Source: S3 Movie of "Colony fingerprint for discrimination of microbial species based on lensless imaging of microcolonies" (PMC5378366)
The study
The authors place a thin, sealed culture chamber directly on a CMOS image sensor, with no lens, and record microbes on agar over time. They film several species in the same way and measure features of the images, such as growth rate, time of appearance and intensity.

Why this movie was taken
It is the time-lapse record for one species, the bacterium Pseudomonas aeruginosa (strain ATCC 9027), dropped as a suspension on 1.5% agarose-LB medium and kept at 37°C. There is no fluorescent marker or drug treatment. A blue LED 12 cm above lights the chamber, and grey levels show the light reaching the sensor, shaped by scattering and diffraction in the sample. Single panel. Images were captured every 5 min; the printed clock runs from 00 h 00 min to 10 h 00 min. There is no scale bar; the whole sensor covers 6.55 × 4.92 mm (3.2 µm pixels), but the paper does not say whether the movie shows all of it.

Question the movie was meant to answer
Can colony formation by this species be followed without a lens, and if so, when do colonies become visible and what are their size, shape, texture and contrast over time?

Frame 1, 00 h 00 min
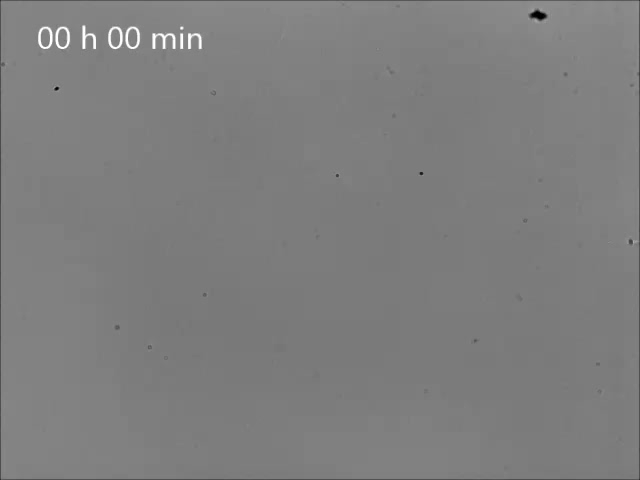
Single cells of *Pseudomonas aeruginosa* have just been placed on nutrient agar, and each viable one could found a colony. The bacterium is a rod roughly 0.5-0.8 µm wide and 1.5-3 µm long. In other work it doubles about every 25-35 minutes in rich medium at 37°C once past lag, fuelled mainly by aerobic respiration of the amino acids and peptides in LB, so oxygen in this sealed chamber may eventually become limiting. Daughters stay close together, held by crowding, pili and secreted polysaccharides such as Psl. Firm 1.5% agar should largely suppress flagellar swimming and swarming, but type IV pili can still pull cells outward by twitching, so growth and motility together may set colony shape. The movie tests when these clones scatter enough light to be detected without a lens, and how their outline and texture then develop.

At time zero no colony is detectable: the agar transmits light almost evenly. A lone rod is smaller than one 3.2 µm pixel and scatters weakly, so this blank field does not mean the agar is empty. The few sharp dark specks and faint rings are probably particles or chamber defects; only later growth could mark any of them as bacterial. The founders are presumably in lag, adjusting their metabolism before dividing, though this frame cannot show that.

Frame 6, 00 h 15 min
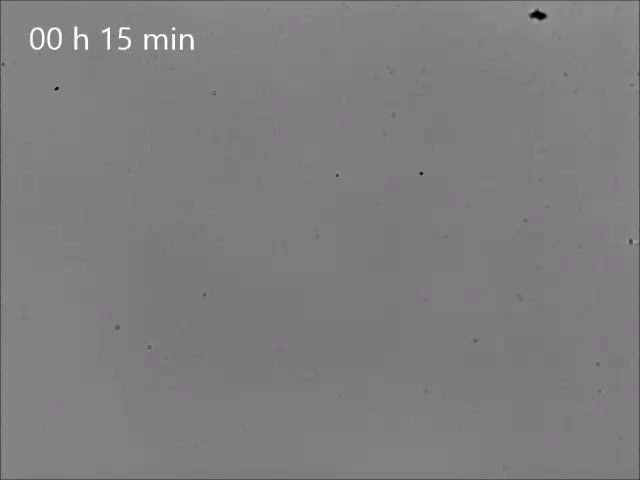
The bacteria show no detectable growth or movement over these first 15 minutes, but little can be read from that: the video repeats almost the same heavily compressed picture through this interval, so fixed specks and rings would look unchanged whatever the faintest objects did. The biology gives the same expectation. The interval is shorter than even one doubling at this species' fastest usual rate, so each founder is probably still a single cell, or at most a pair, well below what the sensor can register.

The blank field therefore cannot separate lag from the very start of growth. In other bacteria moved to fresh medium, this is when cells rebuild ribosomes, take up nutrients and add mass before their first division, and the founders here are probably doing the same. The dark specks may be particles or chamber defects, but these minutes cannot rule out that one of them is a clump of cells.

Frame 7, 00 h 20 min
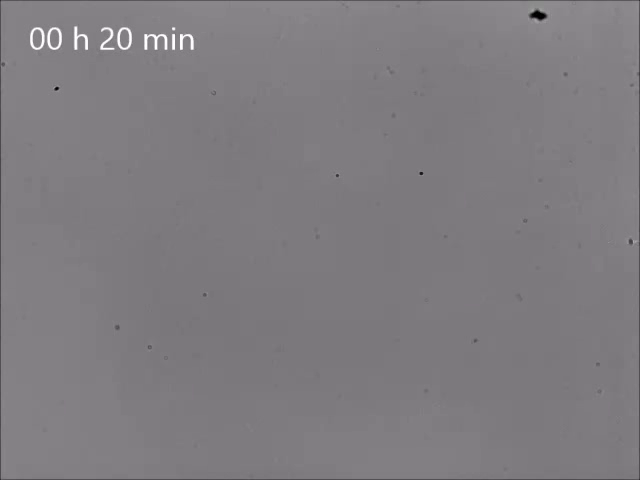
The bacteria still show no detectable growth at 20 minutes: no new scattering spot stands out, and the established specks and rings keep their place. A few very faint dark smudges look clearer than five minutes ago. They are probably fixed objects that the compressed video is only now beginning to draw, not new growth, because many emerge together as the picture sharpens. Nothing marks them as bacterial.

Five minutes is only a fraction of one division cycle, so even a founder already out of lag would have added little mass. The strong specks have not shifted, so the chamber is not visibly drifting. That matters because a colony will later have to be recognised as a spot that strengthens and widens at a fixed place.

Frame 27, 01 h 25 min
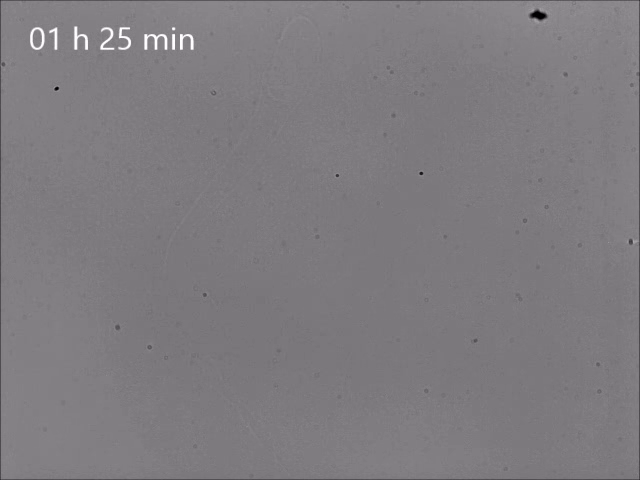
The founders have still not built a detectable colony after 85 minutes: no spot steadily strengthens or widens, and the established specks keep their size and place. Some cells may well have begun dividing. At this species' known rates, a founder with a short lag would have produced only about two to eight cells by now, a single layer a few micrometres across. That is only one or two sensor pixels wide and too thin to scatter much light, so invisible growth and continued lag remain equally possible.

The faint curved lines and many weak spots were already present by 30 minutes and have held their places since, so they probably became visible as video compression eased. They do not behave like swarming fronts or twitching trails, which should advance; the lines may be marks in the agar or the dried edge of the drop. Nothing yet shows that the weak spots are bacterial.

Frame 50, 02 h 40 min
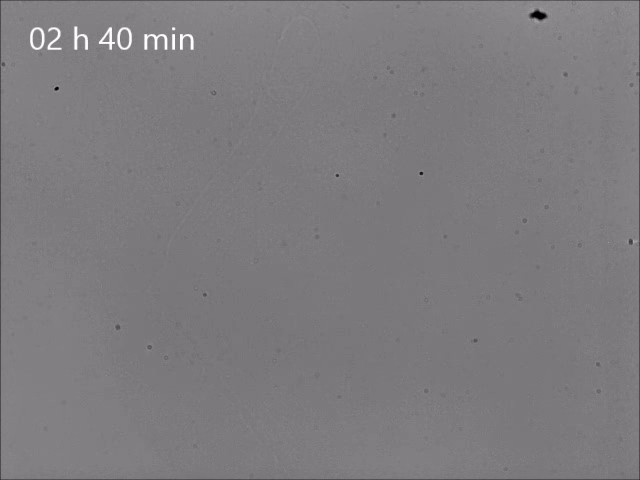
The founders' descendants are probably just reaching the edge of detection at 2 h 40 min. No clear colony stands out, but from about 2 h 25-30 min a few fixed points brighten by a trace, mostly no stronger than the background noise. The established specks keep their size and place. If lag lasted 30-60 minutes, a founder dividing at this species' known rates could by now have about 10-40 descendants. Those cells would probably still form a single layer about 5-10 µm across, only a few sensor pixels wide. In other rod-shaped bacteria on agar, crowding pushes cells into a second layer only later, and that thickening should strengthen a colony's scattering.

The unchanged specks are now more informative. A healthy clump of cells should have multiplied several-fold, so they are probably particles or defects, or possibly cells that are not growing. Parts of the faint curved lines fade or sharpen slightly, but no front advances; slow wetting or drying of the agar surface, or compression, explains this better than swarming.

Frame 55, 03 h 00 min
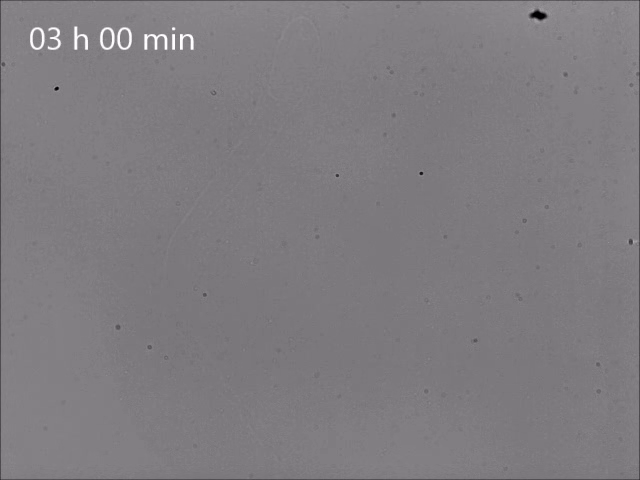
The first microcolonies are now emerging. By 3 h about twenty tiny bright points stand just above the background at fixed places, where almost none could be told from noise 20 minutes earlier. The established dark specks hold their place and size. Against my expectation, the young clones brighten rather than darken. *Pseudomonas* cells are nearly transparent, so a small cell patch absorbs almost no light and mainly bends and delays it, and may be acting as a weak lens.

With a 30-60 minute lag and known doubling times, each clone would hold roughly 10-60 cells. Twenty minutes is less than one full doubling at those rates, so this is probably steady growth crossing a detection limit rather than a burst. Detection probably depends on thickness as well as cell number, and other clones are probably still hidden in the background because they are slightly smaller or flatter.

The faint curved lines fade in places without advancing, which again argues against a swarming front and fits changes in surface wetting or video compression.

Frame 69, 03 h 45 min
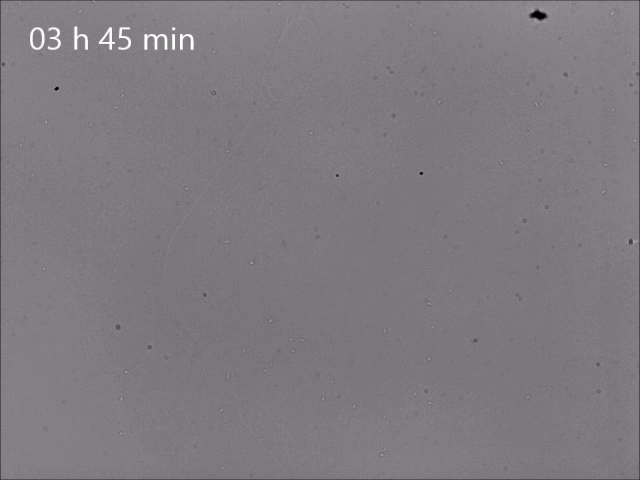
The founders' descendants have now nearly all become detectable microcolonies: the faint bright points of 3 h are joined by many more, most are detectable by about 3 h 20 min, and dozens have strengthened at fixed places by 3 h 45 min. Fixed position with rising contrast is what clonal growth predicts, whereas the old dark specks stay unchanged, supporting their reading as particles or defects.

With a 30-60 minute lag and known doubling times, each clone would hold roughly 25-220 cells, perhaps crowded enough to begin piling up. Many spots have bright centres with darker edges, so the nearly transparent cell patches are probably bending light like weak lenses rather than absorbing it. Most clones reach the same brightness within about 40 minutes of one another, little more than one doubling time, which suggests broadly similar lag and growth among founders. Some look slightly elongated, perhaps from rod alignment, but diffraction prevents a firm reading of shape.

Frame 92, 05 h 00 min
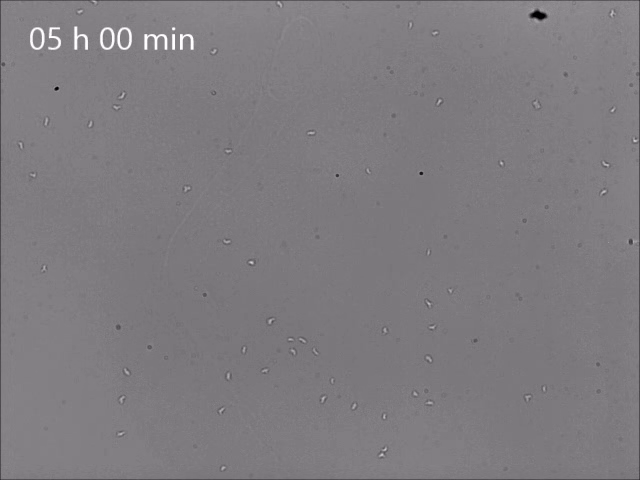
The microcolonies are now in sustained growth, and many are becoming elongated rather than round. Each stays anchored at its site while it lengthens and strengthens steadily from 3 h 45 min to 5 h, with no sudden spreading. Known doubling times predict roughly a four- to eightfold rise in cell number. The roughly doubled length of many colonies is compatible with that, although diffraction makes size an imperfect measure of biomass.

Rods, bent bars, and V- or Y-like forms persist and enlarge with different orientations, even between neighbours, which argues against a shared drying flow or optical smear. Probably each founder's division axis left a lasting bias: daughters push end to end, align, then buckle or slide alongside one another. Twitching rafts could also create arms, but no single cells are resolved. The bright cores with dark rims still suggest lens-like mounds. The unchanged dark specks again behave as non-growing objects.

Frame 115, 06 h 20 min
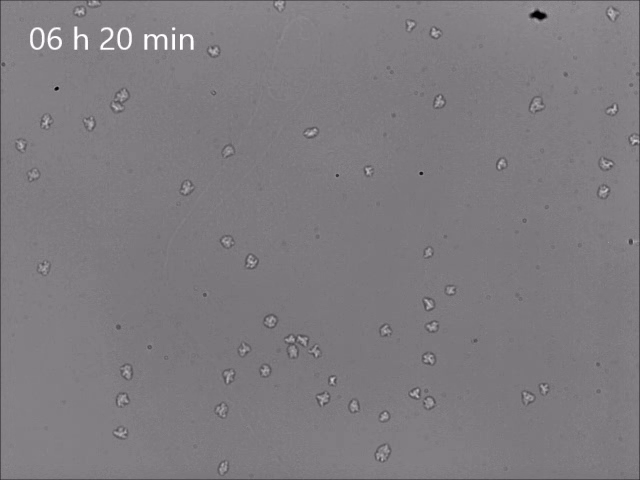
The microcolonies are filling out sideways, turning from bars and V-shapes into compact, lobed discs. Many first gain side branches, becoming X- or star-like by about 5 h 40-50 min, and then the gaps between the branches fill in by 6 h 20 min. Probably, end-to-end chains of rods buckle under growth pressure, and daughters spread into the notches while others may pile up. In *E. coli* and *P. aeruginosa*, adhesion concentrated at the cell poles promotes such rearrangement of daughters (PMC5856753). The branched bright ridges inside a dark rim may mark thicker cell layers along the first axes, though diffraction could create some of this texture.

Outlines cover roughly three times more area, about one and a half doublings in 80 minutes. That is slower than the known division rate would give, so either cells add layers that the outline does not show or they divide more slowly than assumed. The closest neighbours now touch, and one pair has merged into a single outline. Crowded colonies are not smaller than isolated ones, so competition for nutrients or oxygen is not yet evident.

The founder-axis bias I called lasting now looks mostly temporary, although a few colonies remain oval.

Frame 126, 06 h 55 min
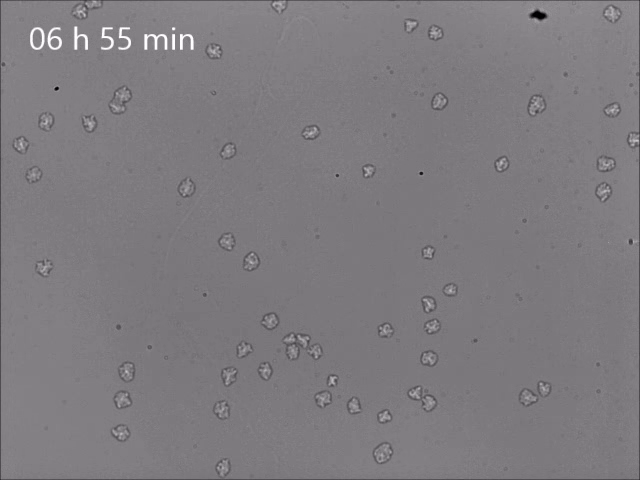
The microcolonies keep spreading outward while filling their notches, so many now have compact, knobbly outlines. Their area rises about one and a half times in 35 minutes, close to the pace of the previous 80 minutes, so expansion as a whole has not clearly slowed. The first inequality does appear: colonies with more and closer neighbours widen slightly less than sparser ones. That is the pattern expected if clones begin to draw on shared nutrients or oxygen, though the difference is still small.

Inside many colonies, the few branched bright ridges break up into finer grain and the bright centres dim. The patches are probably becoming broader and flatter, so they focus light less, while daughters form small, differently aligned patches that erase the first branches. Diffraction shapes this texture too. Some colonies still carry star-like points, and one pushes out a new bump, so margins do not advance evenly.

Touching neighbours press together but keep a waist or seam, suggesting the clones abut with little mixing. No thin sheet spreads outward, so swarming remains unsupported.

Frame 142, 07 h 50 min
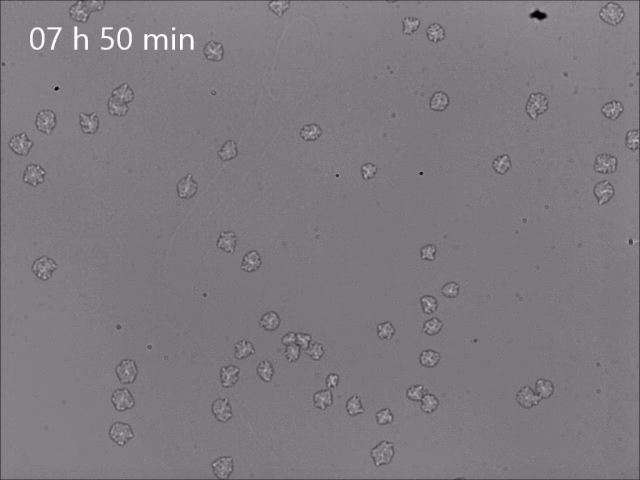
The colonies are still expanding, but more slowly and no longer evenly. Those along one flank widen by about a quarter to a third in 55 minutes and those on the opposite flank by about a fifth to a quarter, while the tight cluster of four and several nearby colonies barely enlarge. Widening falls closely with the number and nearness of neighbours, as expected if clones share nutrients or oxygen, so competition now looks likely. A fairly isolated colony near the middle grows at about the average pace, so it does not contradict this. Oxygen supply across the sealed chamber may matter as well.

Colony interiors keep losing their bright centres without turning dark, so the outlines are spreading as translucent patches and there is no optical sign that slowed colonies are thickening instead.

Fast-growing colonies push out short points, giving star- or gear-like edges with bright streaks running inward. Probably, aligned packets of rods advance at the points, driven by growth pressure or twitching, and would reach fresher medium first. This weakens my view that the notches simply fill in. A close pair has grown into contact, and older contacts keep their seams, so touching clones still show little mixing.

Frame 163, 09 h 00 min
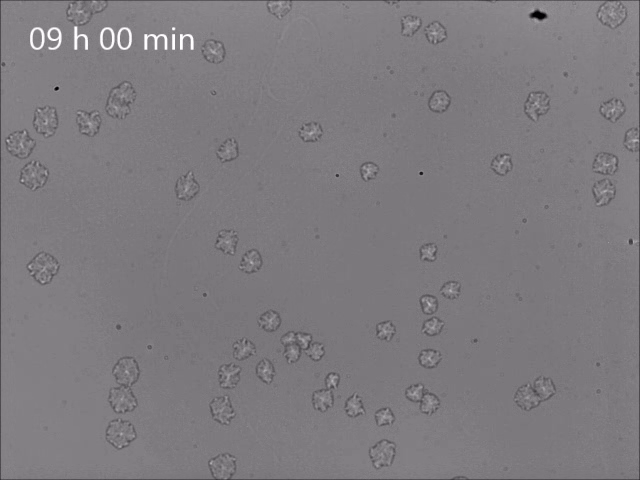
The colonies' expansion is slowing further and is graded across the chamber. Colonies nearest one flank still widen by roughly a quarter in 70 minutes, steadily through the interval; the gain falls to about a tenth by the middle, even in isolated colonies, and the tight cluster hardly enlarges. The opposite flank, which kept ahead of the middle until 7 h 50 min, now gains little more than the middle does. Even the fastest gain only about 1.6-fold in area; unrestricted doubling every 25-35 minutes would give at least fourfold more cells.

Nearness of neighbours still predicts slower growth, but position now matters as well, so crowding alone no longer explains the pattern. Shared depletion plus uneven oxygen supply is a plausible cause: *P. aeruginosa* respires fast enough to create strong oxygen gradients in colonies (PMC9123002) and grows poorly without oxygen unless it has nitrate or another alternative acceptor. Uneven moisture could also contribute.

One still-growing colony closes a deep side notch by about 8 h 25 min, then pushes out a new lobe, so filling and protrusion alternate; another colony keeps its cleft. Two neighbours on the active flank grow into contact without losing their separate outlines. No thin swarm sheet appears.

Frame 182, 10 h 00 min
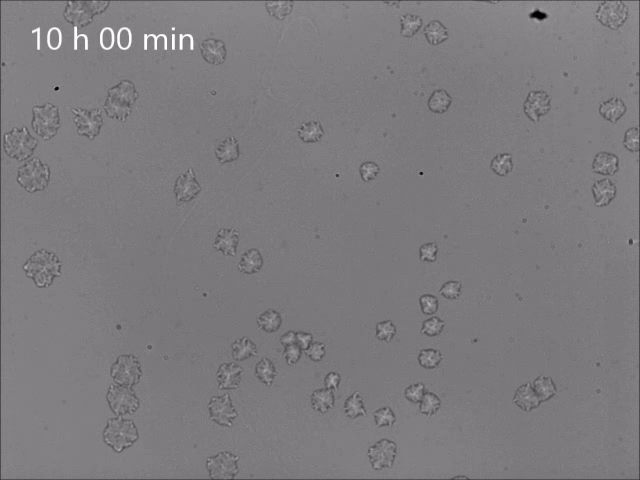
Colony expansion is now confined almost entirely to one flank of the chamber. The colonies there widen by roughly 10-15% over the hour, in small steady gains, while those in the middle and on the opposite flank gain only about 3-6%. The gain now follows distance from the active flank rather than nearness of neighbours, which suggests that oxygen, moisture or another resource is better supplied from that side. The stalled colonies may still be metabolically active, but their interiors barely change in brightness, so nothing indicates that they are thickening.

Growth at the active edges is concentrated in finger-like points. One cleft colony lengthens its arms on both sides of the notch without filling it. Aligned cells at the tips probably gain from fresher medium, and twitching rafts could help, but no single cells are resolved. Two more pairs of neighbours on this flank close to contact or near-contact, keeping their separate outlines.

By 10 h the clones are compact, jagged-edged colonies with pale, grainy, translucent interiors, about 0.2-0.4 mm wide if the movie shows the whole sensor. No swarm sheet has appeared.

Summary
*Pseudomonas aeruginosa* founders divide on nutrient agar, and their crowded daughters build clonal colonies. Lag and early division passed unseen, because small, nearly transparent clones scatter little light. Traces appeared at about 2 h 30-40 min, roughly twenty microcolonies were faintly detectable by 3 h, most by 3 h 20 min, and nearly all by 3 h 45 min. They lengthened into bars and V-shapes by 5 h, branched by about 5 h 40-50 min, and filled into lobed discs by 6 h 20 min. This is probably end-to-end growth followed by buckling and sideways spreading.

Outlines covered about three times more area between 5 h and 6 h 20 min and kept that pace to about 6 h 55 min. Expansion then slowed and became uneven. At first colonies with many near neighbours fell behind; later, position took over, and by 10 h only one flank was clearly growing. From 6 h 55 min to 10 h, colonies on that flank widened 1.7- to 2-fold, those in the middle by about a third to two-fifths. Shared depletion plus uneven supply of oxygen, moisture or nutrients is plausible. Later edges advanced as fingers. No swarm sheet formed, in keeping with firm agar suppressing swarming. Viability and single-cell motility remain unseen.

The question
Yes for detection, timing and shape; partly for size and contrast. No colony is detectable at 0 h or 1 h 25 min; about 55 are countable at 6 h 55 min, at least one of them a merger of two clones. First appearance is faint at about 3 h and clear at 3 h 45 min. Colonies change from spots to bars, stars and lobed discs, then jagged discs at 10 h. If the movie shows the whole sensor, typical widths are about 0.15-0.2 mm at 6 h 55 min and 0.2-0.4 mm at 10 h. Contrast starts bright: centres exceed the background by about 20 grey levels at 5 h, 8 at 6 h 55 min and almost none at 10 h, leaving grainy interiors with dark rims. In the companion movies, *E. coli* and *Salmonella* colonies turn dark, by about 35 grey levels at 10 h, so these *P. aeruginosa* colonies are probably flatter or less opaque. Texture mixes cell arrangement with diffraction.

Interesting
1. Growth differs across the chamber. Crowding predicts slower widening from about 6 h 20 min to 9 h, and distance from one flank predicts it in the last hour. I am confident of the pattern, but not the cause; oxygen limitation is possible. Test by rotating the chamber, varying seeding density, mapping oxygen, opening it, or adding nitrate as an alternative electron acceptor.

2. Colonies branch, fill in, then grow fingers. Early branches may reflect division and buckling, which polar adhesion favours (PMC5856753); later fingers may reflect twitching or better access to nutrients. The sequence is clear, but its mechanism is uncertain. Compare wild type with *pilA* mutants, which lack type IV pili, on different agar strengths, using high-resolution microscopy.

3. Many touching colonies keep a waist or seam, although at least one early-contact pair merged into a single outline. Clones may mix little, and contact timing may matter. I am moderately confident of the seams, but mixing is unseen. Grow two differently labelled fluorescent strains together and image their contacts, including a Psl-deficient strain.

